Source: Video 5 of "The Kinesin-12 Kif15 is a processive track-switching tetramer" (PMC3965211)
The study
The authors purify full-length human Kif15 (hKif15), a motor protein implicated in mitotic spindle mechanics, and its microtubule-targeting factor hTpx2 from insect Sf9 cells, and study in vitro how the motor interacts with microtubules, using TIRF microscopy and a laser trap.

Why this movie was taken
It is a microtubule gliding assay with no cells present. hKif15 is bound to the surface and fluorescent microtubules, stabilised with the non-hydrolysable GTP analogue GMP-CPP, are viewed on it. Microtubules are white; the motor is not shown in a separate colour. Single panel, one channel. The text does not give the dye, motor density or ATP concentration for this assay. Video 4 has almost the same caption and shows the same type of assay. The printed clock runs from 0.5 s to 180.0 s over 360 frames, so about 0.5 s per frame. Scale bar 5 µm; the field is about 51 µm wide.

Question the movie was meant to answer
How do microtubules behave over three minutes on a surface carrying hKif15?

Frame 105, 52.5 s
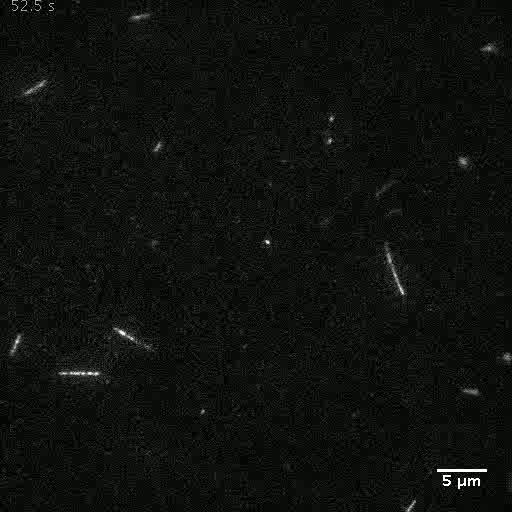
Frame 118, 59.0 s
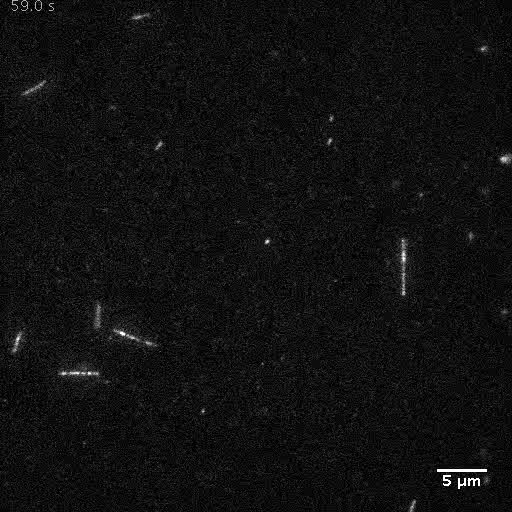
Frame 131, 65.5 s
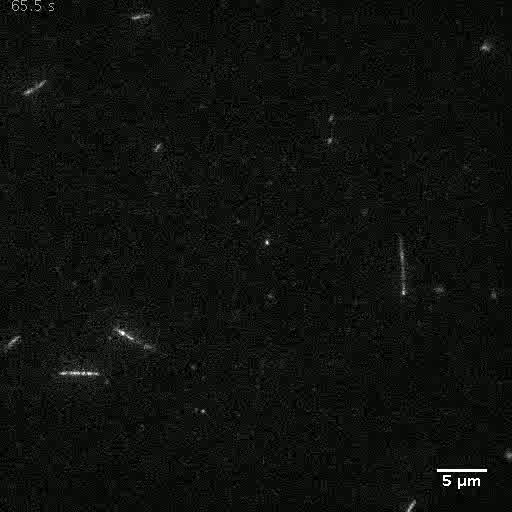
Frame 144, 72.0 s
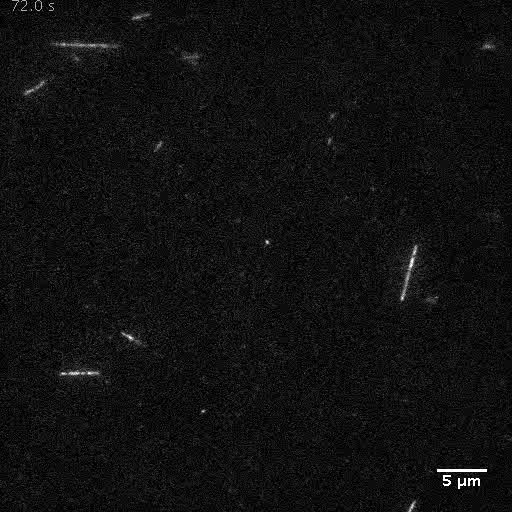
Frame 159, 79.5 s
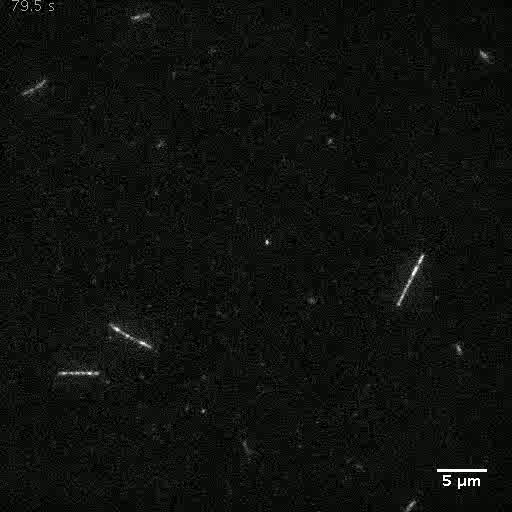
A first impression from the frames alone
Microtubule tips stop the sliding contact without releasing the filament. Seen: a small contact reaches a tip on three occasions: the rear tip of the long microtubule (about 50-71 s), one tip of the swivelling microtubule (about 72-74.5 s) and its opposite tip (from about 106.5 s). None clearly leads to prompt loss, and twice the lattice slides back through the same point. Inference: a contact diffusing on the lattice should often run off an open end. With the 0.03 µm²/s in my summary, about 1 µm of wandering is expected in 15 s, yet the long microtubule's rear tip stays within about 0.2 µm for at least 13 s. The ends may therefore trap or reflect the contact, through an end-preferring motor, a multivalent hKif15 with a second binding site, or nonspecific sticking of a tip. My notes recorded each event but did not treat end retention as a shared property.

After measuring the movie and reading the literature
Microtubules often pivot on their ends without release
Microtubules held at one point on Kif15-coated glass often slide until that point is at a filament tip and then pivot there for seconds to tens of seconds, although one of five such filaments did let go; the paper already reports this pivoting and links it to the motor lingering at microtubule ends.

Microtubules in this assay lie on glass carrying Kif15 and are often held at one point. The first reader saw that when this point reached a tip, on three occasions, the filament was not lost. The pixels confirm those three events but not a general rule: a fourth filament, at the left edge, pivots about its upper tip for three to four seconds and is then gone. Across the two movies, four of five persistent filaments seen pivoting at a tip were kept.

For the swivelling filament the pivot on the glass stays within about 2 pixels in all well-lit windows. A kymograph around it shows the lattice sliding to and fro. The contact touched one tip at 72-74.5 s, slid back, crossed the filament and sat at the other tip from 105.5 to at least 131 s. The body then left the evanescent field, a faint spot stayed at the pivot, and a filament reappeared with its tip there. The long microtubule kept its rear tip at its contact from about 27 to 71 s, clearly swinging from about 45 s, and slid back. In Video 4 two filaments alternate between tip pivoting and inward slides without loss.

The reader's statistical argument is weaker than it looked. It assumes one diffusion constant, but apparent mobility ranges from about 0.001 to 0.09 µm²/s, and contacts also pause in the interior for 12-20 s, often with fixed angle and so probably a second contact. At 0.03 µm²/s an absorbing tip would still spare a nearby contact for 13 s in a quarter of cases. Single events prove little; repeated long holds favour retention. Trap and reflection cannot be separated here.

The explanation is in print. The source says that Kif15 dwells at ends and, consistent with this, microtubules pivot around their ends in Videos 4 and 5. More than 90% of single motors stay on arrival, median dwell 18.8 s, maximum beyond 152 s, some returning to diffusion. The holds, slide-backs and the one release fit those values. CENP-E beads retain 24% of ends for about a minute.

What remains is small: one filament was held at both tips, so one was a minus end, but that visit may be the 2.5 s one, and polarity is unmarked. That Kif15 is the holder is inferred; there is no motor-free control and the motor is not imaged.

Verdict: real, narrower than claimed, and already reported and explained by the authors.

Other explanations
1) Absorbing-end diffusion by luck, about 5%: with D=0.03 µm²/s a contact 0.25 µm from an absorbing tip survives 13 s in 24% and 30 s in 16% of simulated cases, so no single event excludes it. The one release is what it predicts. Several long holds in 4 of 5 filaments speak against it as a general account.
2) Reflecting ends without a trap, about 10%: at D=0.03 only 2.8% remain within 0.5 µm for >13 s, but 28% at D=0.01, and apparent D varied from 0.001 to 0.086 µm²/s. Interior plateaus at 48.5-68 s (swivelling) and 93-110, 117-138 s (long) weaken the claim that stillness is special to tips; most have small angle spread, suggesting a second contact. For the 2.5 s visit reflection suffices.
3) Nonspecific tip sticking, about 5%: no motor-free control. Against it, the same lab point holds successive lattice positions and both tips.
4) Several motors, or Kif15's second motor pair or a non-motor site, holding the tip: compatible with the best explanation and not separable here.
5) Free end leaving the TIRF field: real, explains fading of the body, not the fixed tip.

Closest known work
PMC3965211 (source, opened): same finding, same explanation. What is left: tracks and dwell numbers for Videos 4/5, and one filament held first at one tip, then the other.
PMC6459870 (opened in passages): GMP-CPP microtubules gliding on immobilised CENP-E beads; most detach when the plus end arrives, 24% of ends are retained for 1.1 ± 0.3 min; its abstract says Ndc80 gives lasting association by diffusion without end-binding. Same: lateral contact becomes end contact on a surface. Differs: motor, beads, direction of gliding known.
PMC5405935, PMC6510761, PMC3919264: only openings read in search results, no such result seen there.

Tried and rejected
Blob tracking jumped to the neighbouring horizontal filament when the swivelling one left focus; replaced by pivot-centred kymographs, with tracks after 131 s discarded. A uniform 0.138 µm/s crossing was my first reading; the fit gave 0.065-0.076 µm/s. Automatic end-run lists in Video 4 had wrong pivots for the mid-right and centre filaments and confused the left one with a static neighbour; the mid-right and upper-right filaments were re-measured, the centre and left ones are not counted. In a check the body is oriented to its brighter side each frame, so it cannot tell which tip is held. 'No release at tips' as a general rule was rejected by a check. A single-D walk was rejected as a null because mobility varies nearly 100-fold.

